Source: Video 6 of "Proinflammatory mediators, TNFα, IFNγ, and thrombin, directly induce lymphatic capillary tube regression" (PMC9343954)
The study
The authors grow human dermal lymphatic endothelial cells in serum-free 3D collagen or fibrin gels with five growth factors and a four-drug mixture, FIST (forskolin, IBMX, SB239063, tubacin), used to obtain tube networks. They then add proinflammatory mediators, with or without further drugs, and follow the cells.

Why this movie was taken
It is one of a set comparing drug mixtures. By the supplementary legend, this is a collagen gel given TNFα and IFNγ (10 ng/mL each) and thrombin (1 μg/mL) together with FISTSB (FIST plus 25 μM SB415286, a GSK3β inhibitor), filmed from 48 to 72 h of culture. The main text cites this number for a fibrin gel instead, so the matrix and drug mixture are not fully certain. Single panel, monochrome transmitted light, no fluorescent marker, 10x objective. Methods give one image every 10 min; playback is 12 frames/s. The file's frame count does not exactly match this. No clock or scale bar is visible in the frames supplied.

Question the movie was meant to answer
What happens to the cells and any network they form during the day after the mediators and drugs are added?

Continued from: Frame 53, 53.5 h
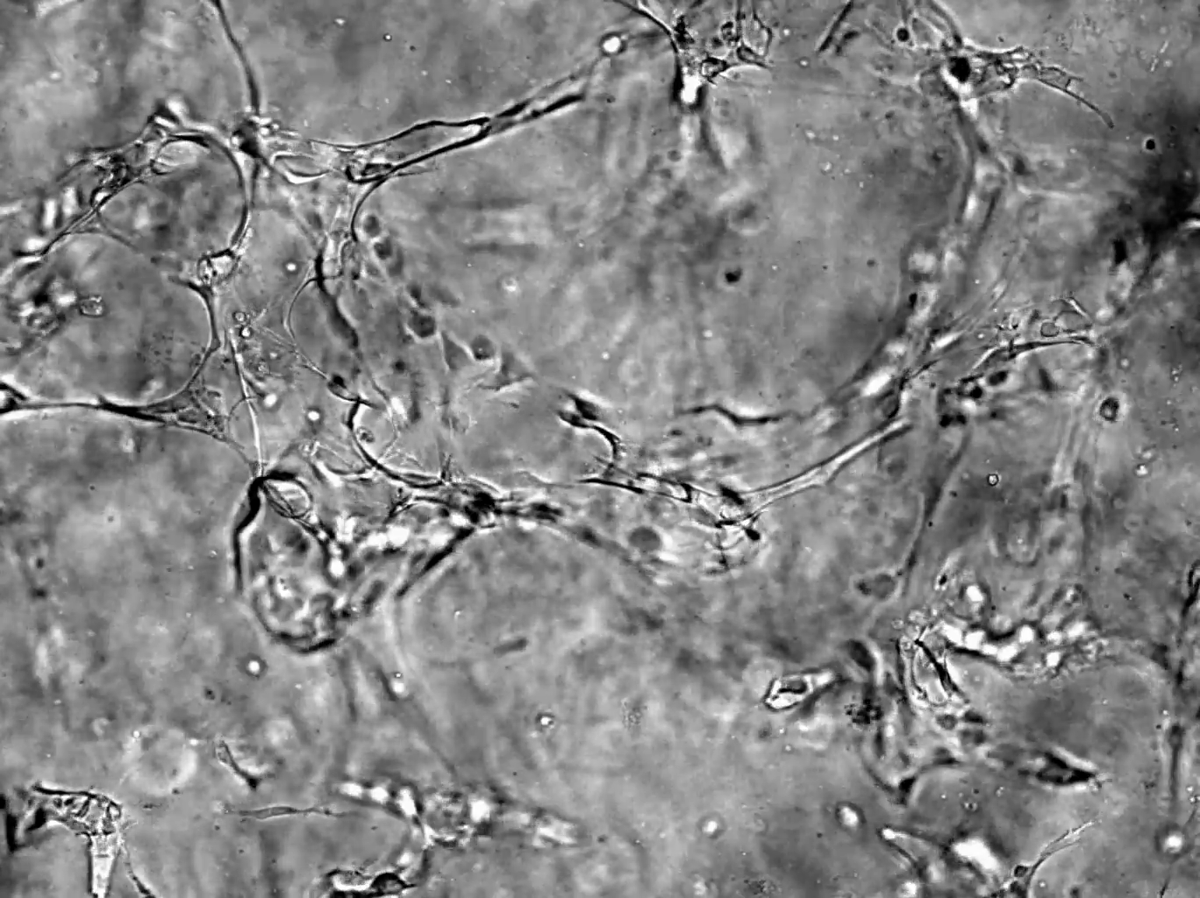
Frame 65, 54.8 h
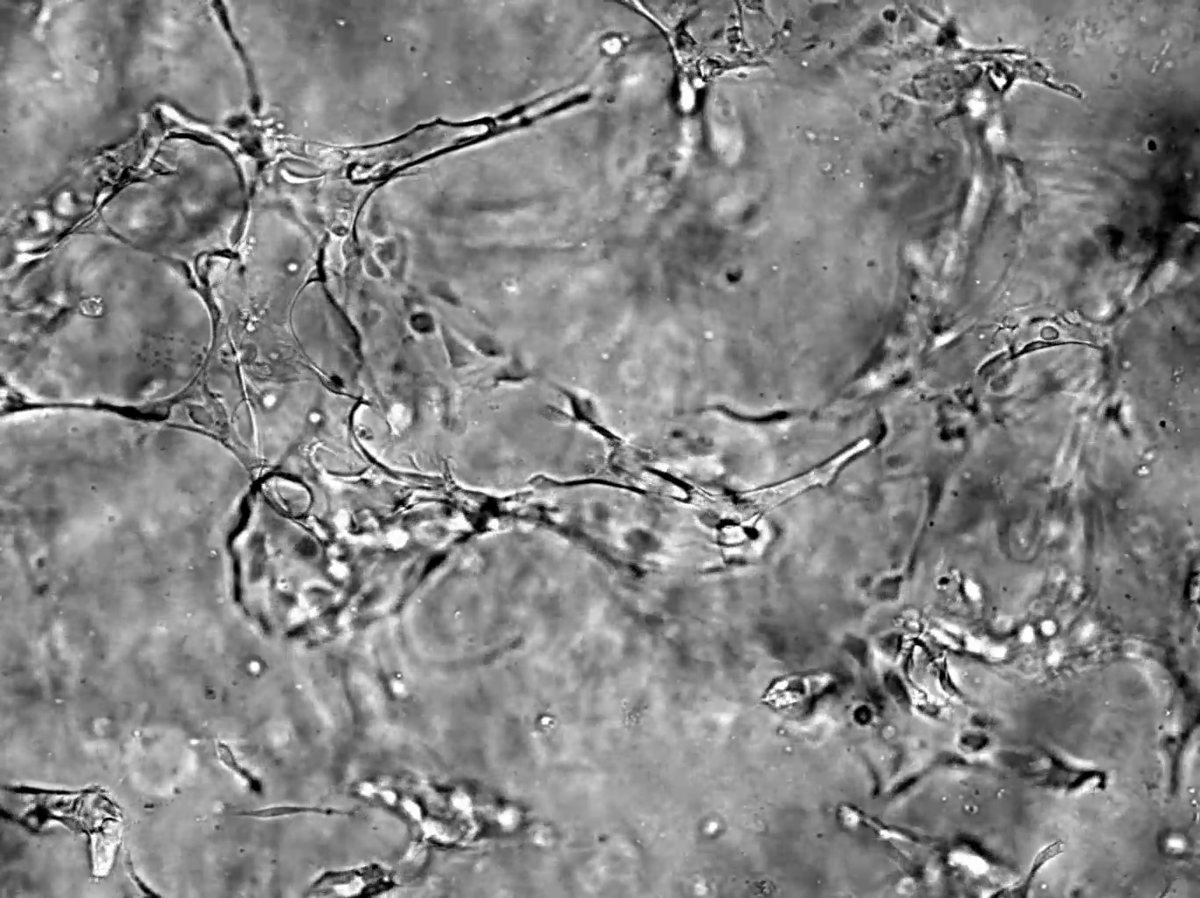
The cells are now releasing one of the network's main cords, so the damage reaches past thin side links. Near 54.6 h, the straight strand from the central cord pulls free of the right-hand cord and draws back to a blunt tip. The far attachment yields while the strand's middle survives, which fits actomyosin tension breaking the weakest junction or anchorage. Along the top, the two-walled cord is now faint in its outer stretch, but that stretch still reaches the upper central cluster, so this cord has weakened without letting go.

Elsewhere, cells mend an earlier break. The isolated strand piece below the central cord closes the last of the gap to its branched node by about 54.1 h and is drawn into it as a beaded clump. Its rear came in as its front advanced, so it travelled as a unit toward its former neighbours, probably migrating or being hauled along a residual thread or matrix track. The hooked cell mass straightens and lines up with the central cord, and the spiky processes at that cord's right end gather into a compact, ring-like body. The sac's lower margin becomes less continuous, so its cohesion may be weakening too.

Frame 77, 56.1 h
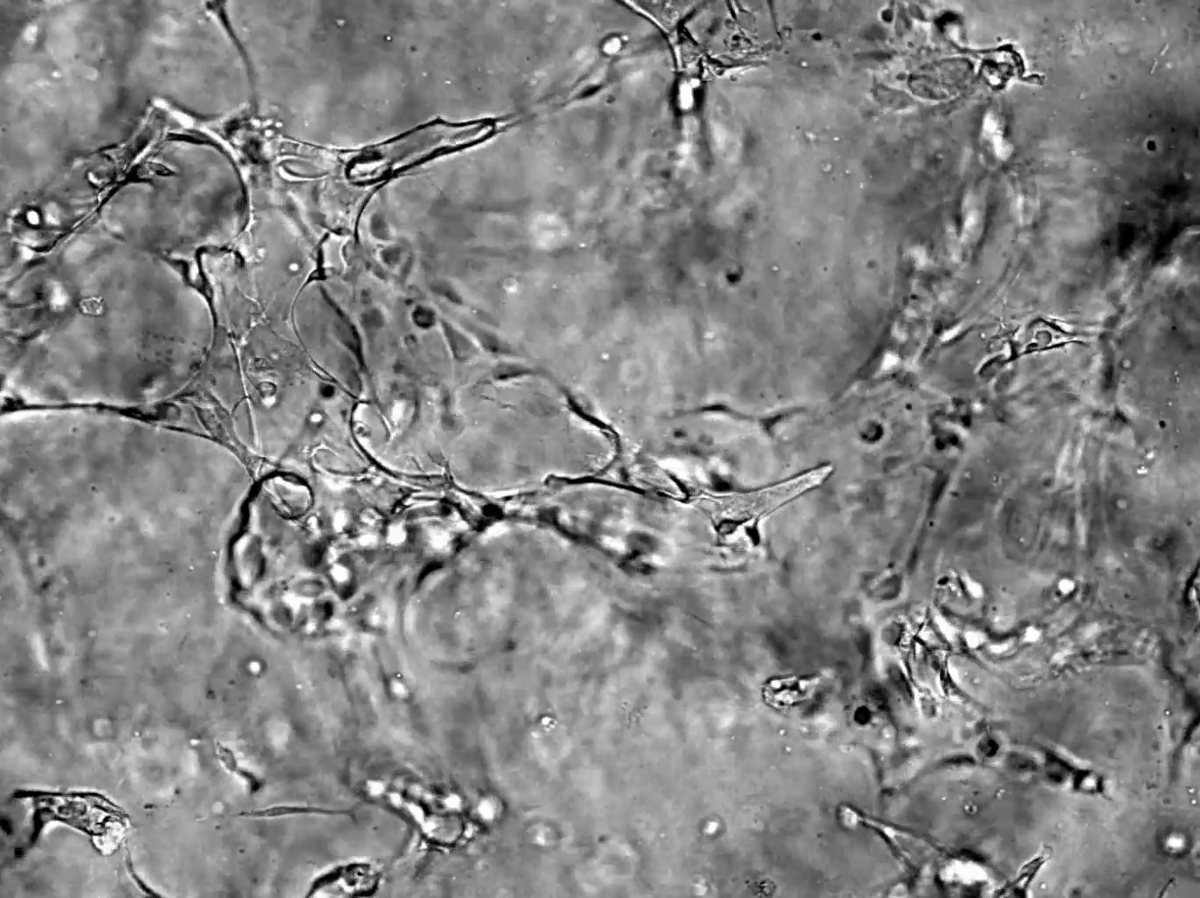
The network is now splitting into shrinking cell groups, although cells on one side are restoring a continuous edge. Around the sac, the strand forming its right margin parts between the central node and the sac's base by about 55.4 h, and the lower border draws up into a cluster of rounded bodies. This supports the earlier suspicion of failing cohesion, probably as actomyosin pull exceeds junctional and matrix adhesion; death of some cells is possible but not shown.

The strand freed from the right-hand cord retracts gradually and narrows to a point, as expected for active contraction after the initial recoil. The upper two-walled segment also shortens: between about 55.3 and 56.1 h its tapered end thins to a fine thread that still runs to the upper cluster. Cells there have probably pulled their bulk back toward the node while one slender extension keeps its hold.

Above the central cord, by contrast, cells of the diagonal cord line up into a smooth arc around a rounded gel space, and the spindle cell beyond it grows branched ends. Protrusion and contact repair therefore persist locally.

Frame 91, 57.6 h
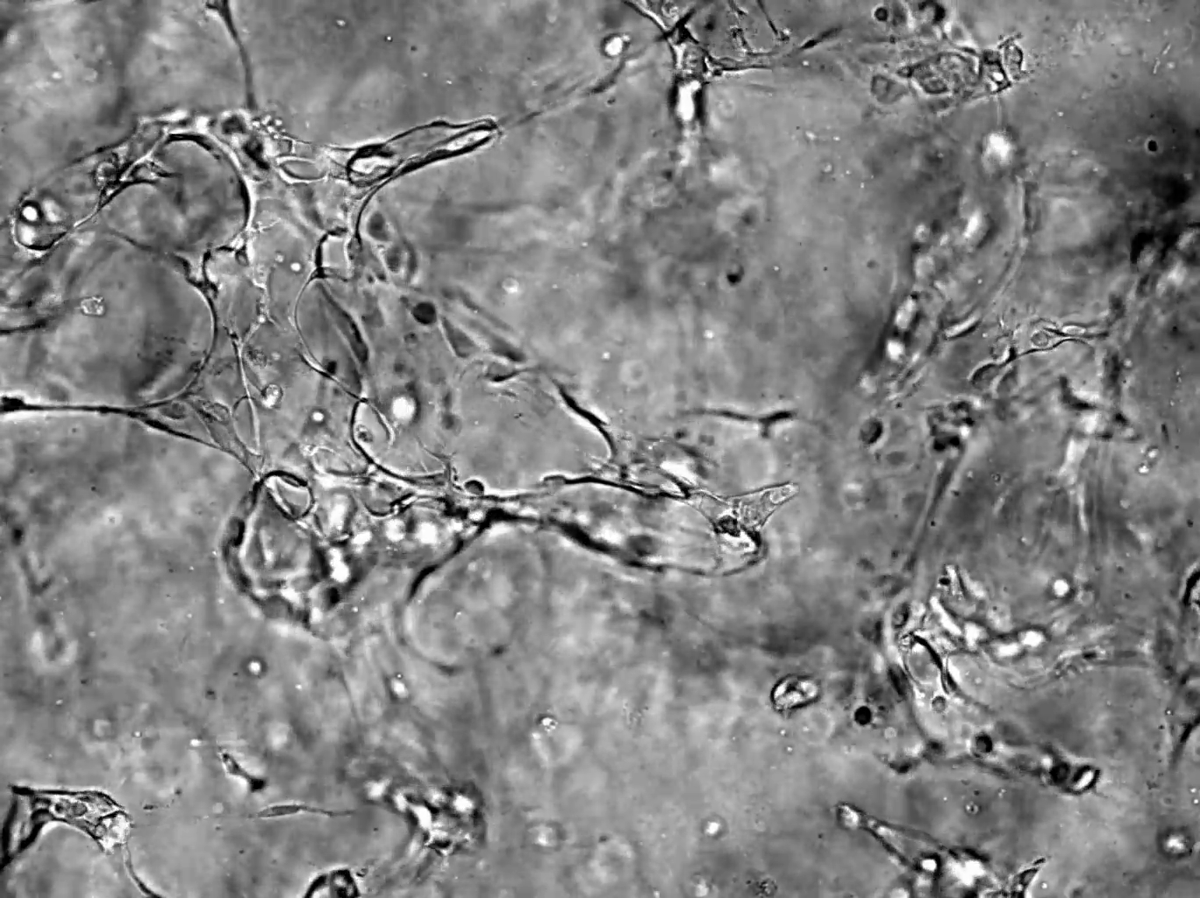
Cells of the central cord are now re-forming a shared border even as its freed end keeps contracting. The tip of the strand that broke from the right-hand cord shortens steadily over the whole interval, with no sudden recoil, which again favours active actomyosin pull. Beneath it, the cord's lower edge becomes continuous with the compact, ring-like body by about 56.6 h, and the two borders then enclose a blunt-ended pocket. Renewed cell–cell contact could produce this, although focus may have revealed part of that edge, and a sealed lumen is not shown.

At lower right, the spiky cells likewise smooth into an arched border around an oval space and appear to join the strand below, so junctional repair is not confined to one place.

Losses continue alongside. The right-hand cord thins and gathers into a beaded group, and the isolated compact cell nearby rounds up further. The upper thread still holds, though it grows no thicker.

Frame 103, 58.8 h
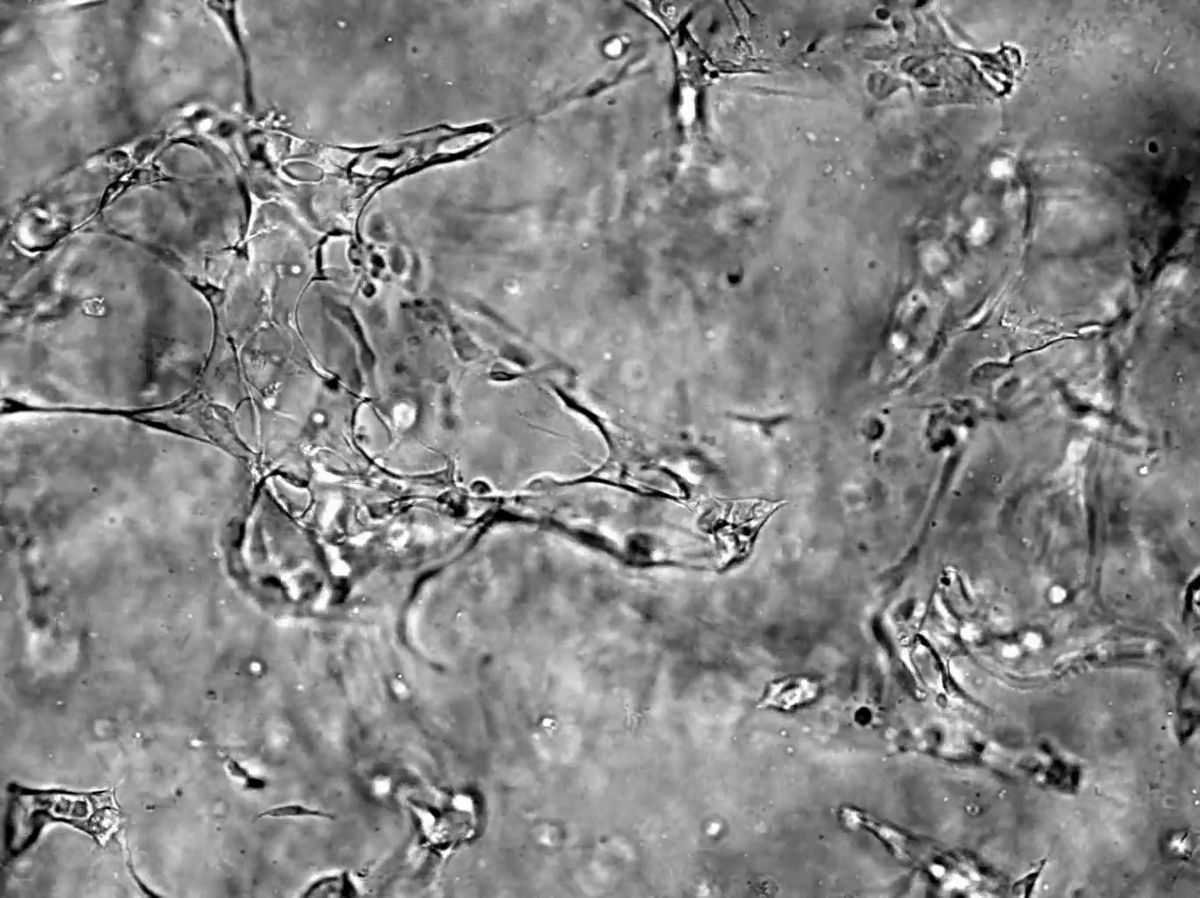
Contraction is undoing part of the recent repair, and some cells may now be dying. At the central cord's freed end, the pocket's curved lower corner draws in step by step and the terminal cells become a compact, angular cap, so the renewed border did not stop actomyosin shortening. Below that cord, a looped process loses its far side and remains as a thickened hook, probably as weak adhesions fail and material retracts. At lower right, the arched border parts from the strand below, so the join I described was short-lived, if it was real.

Beside the diagonal cord, a cluster of small rounded bodies appears by about 58.6 h, and a nearby dark round body gives way to scattered granules at 58.8 h. Neighbouring cells stay equally sharp, so general focus drift does not explain it. Blebbing or early apoptotic fragmentation, perhaps cytokine-driven, is plausible, but movement of that body in depth could mimic it.

Protrusion persists: a fine process extends into the arc's gel space from about 58.0 h, and the isolated compact cell regains points, so its rounding was reversible.

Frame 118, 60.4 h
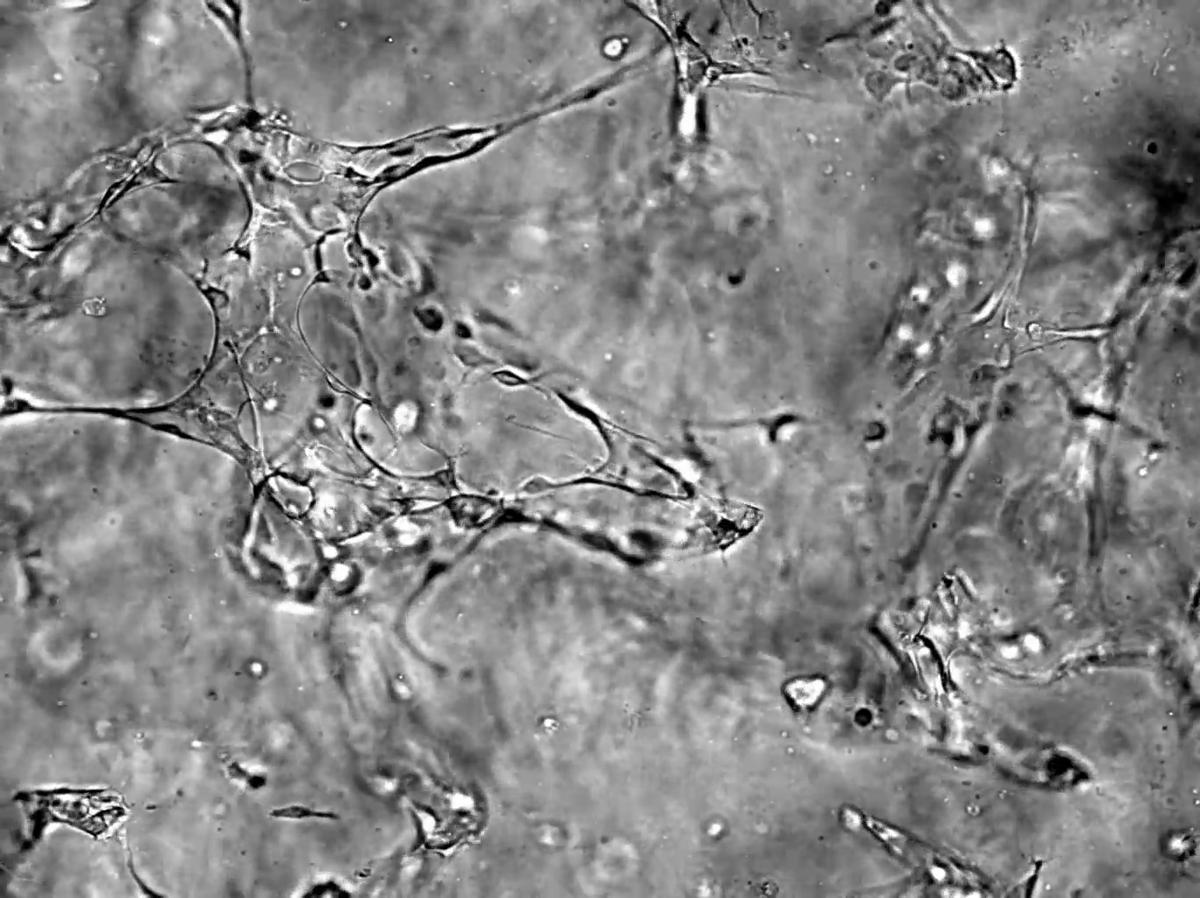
Cells are rebuilding one of the network's longest weak links while its free ends keep contracting. The thin thread between the upper two-walled segment and the upper cluster thickens gradually, and by 60.4 h the segment's blunt end tapers smoothly into it. Cells probably spread along this surviving bridge, using it as a guide for Rac-driven protrusion and new junctions; focus may add some sharpness. The earlier retraction of this segment was therefore reversible.

Beyond the arc, the spindle cell lengthens a thin process toward the network, clearest from 59.7 h, while its body thickens at the opposite end. The central cord's terminal cap instead shortens further, the sac draws up with a round body at its base, and the isolated compact cell loses its points again, so actomyosin contraction persists.

Beside the diagonal cord, the granules gather again into a dark round body by about 59.1 h, and a second dark body stands next to it afterwards. A cell that had finished fragmenting would not re-form, so completed apoptosis is unlikely there; reversible blebbing, movement in depth or even division remains possible.

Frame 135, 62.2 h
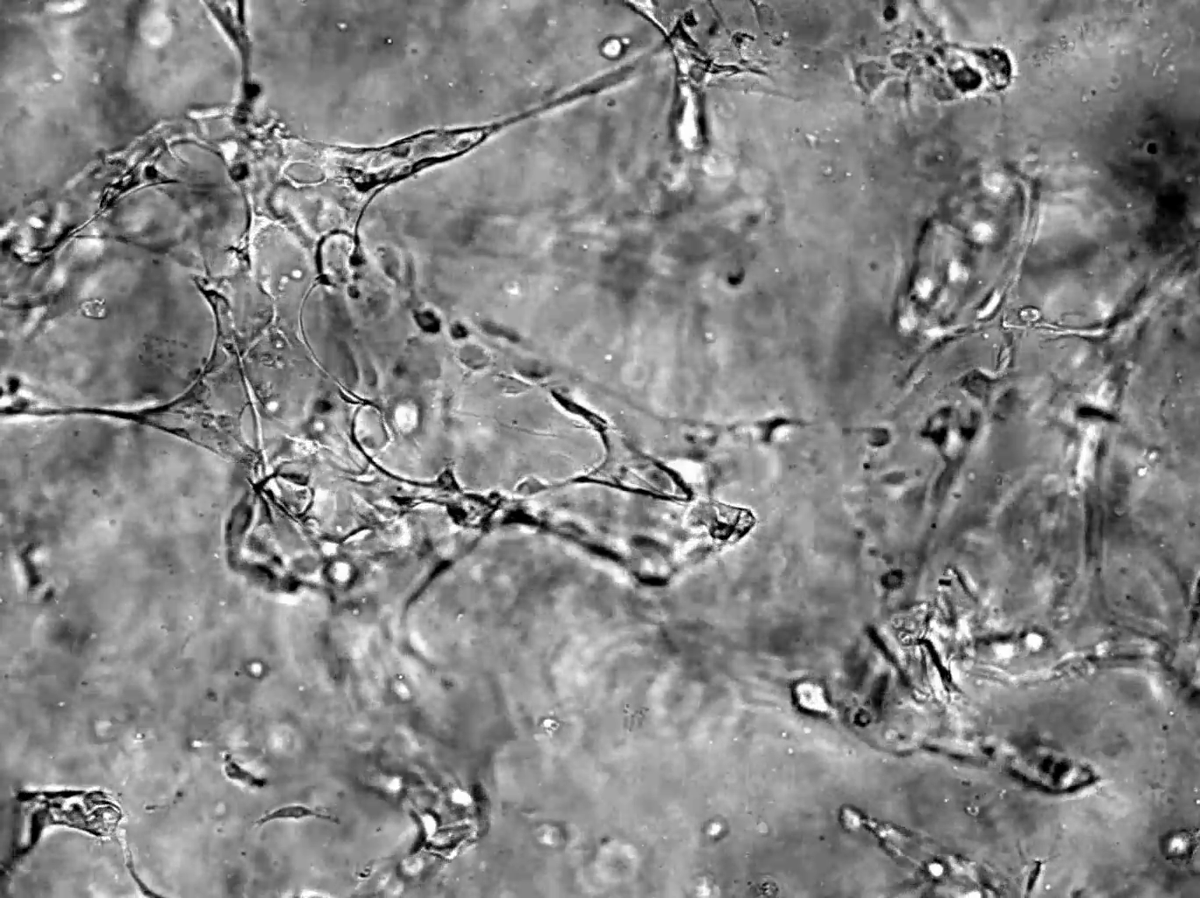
Cells are now bridging some gaps as others shorten, so network contact is being redistributed rather than uniformly lost. The spindle cell beyond the arc, stretched into a fine line, now spans most of the gap from the diagonal cord to a small cell on its far side. The isolated compact cell draws out a point toward the lower-right cluster, clearest from 61.4 h, and nearly meets it. Rac-driven protrusion along shared or tensed matrix could produce both, but junctions are not proven.

In the right-hand cord, the beaded group gains a smooth border around its bright bodies by 61.9–62.2 h. Cells may be rejoining, although focus could simply reveal an existing wall. The bridge beyond the upper segment continues to thicken, so cells are still being added to, or spreading along, that surviving link, while the two-walled segment itself keeps about the same width.

Contraction continues: the crossed cell at far right becomes a compact bar, and the hooked process below the central cord keeps only a faint tail. The arc's upper edge thins too, so its repair may be weakening.

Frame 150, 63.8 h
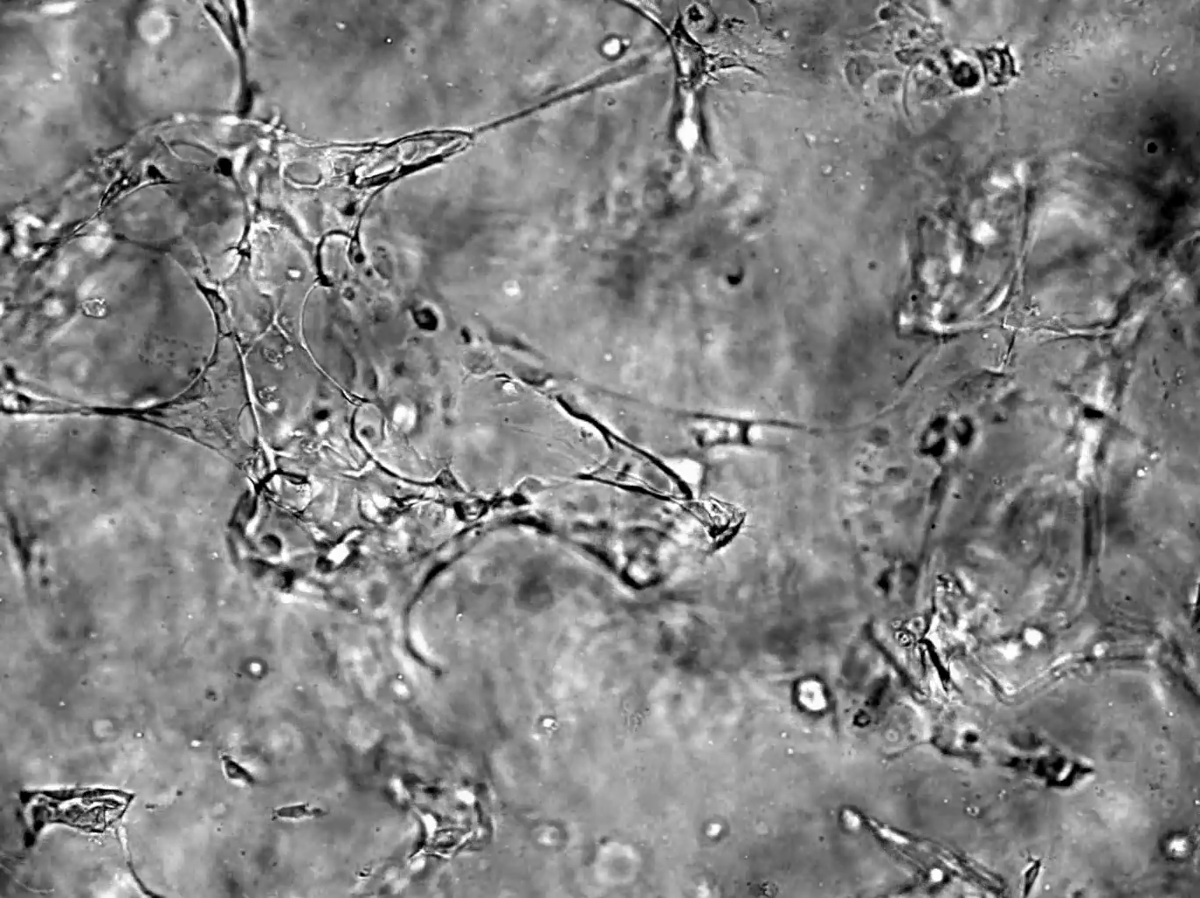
Cells are thickening the straight path along the diagonal cord to the central cord's end, so tension is being carried by a reinforced link. This path grows much more distinct from about 62.5 h onward, while the curved border of the neighbouring arc stays thin but traceable beside it. Cells gathering along the taut path, with junctions holding, would do this; the arc itself is not pulled straight.

Other contacts remain provisional. The upper segment's taper withdraws to a blunt end, though its thread holds, and the isolated compact cell gives up its point by about 63.5 h and rounds up. Beyond the arc, the spindle cell gathers into a thick body while keeping long, fine processes.

Below the central cord, the hooked process now runs as a continuous arch with the cord's lower border, and its tail becomes distinct again. The left plexus barely changes, suggesting that its many interconnected junctions share load better than free-ended strands.

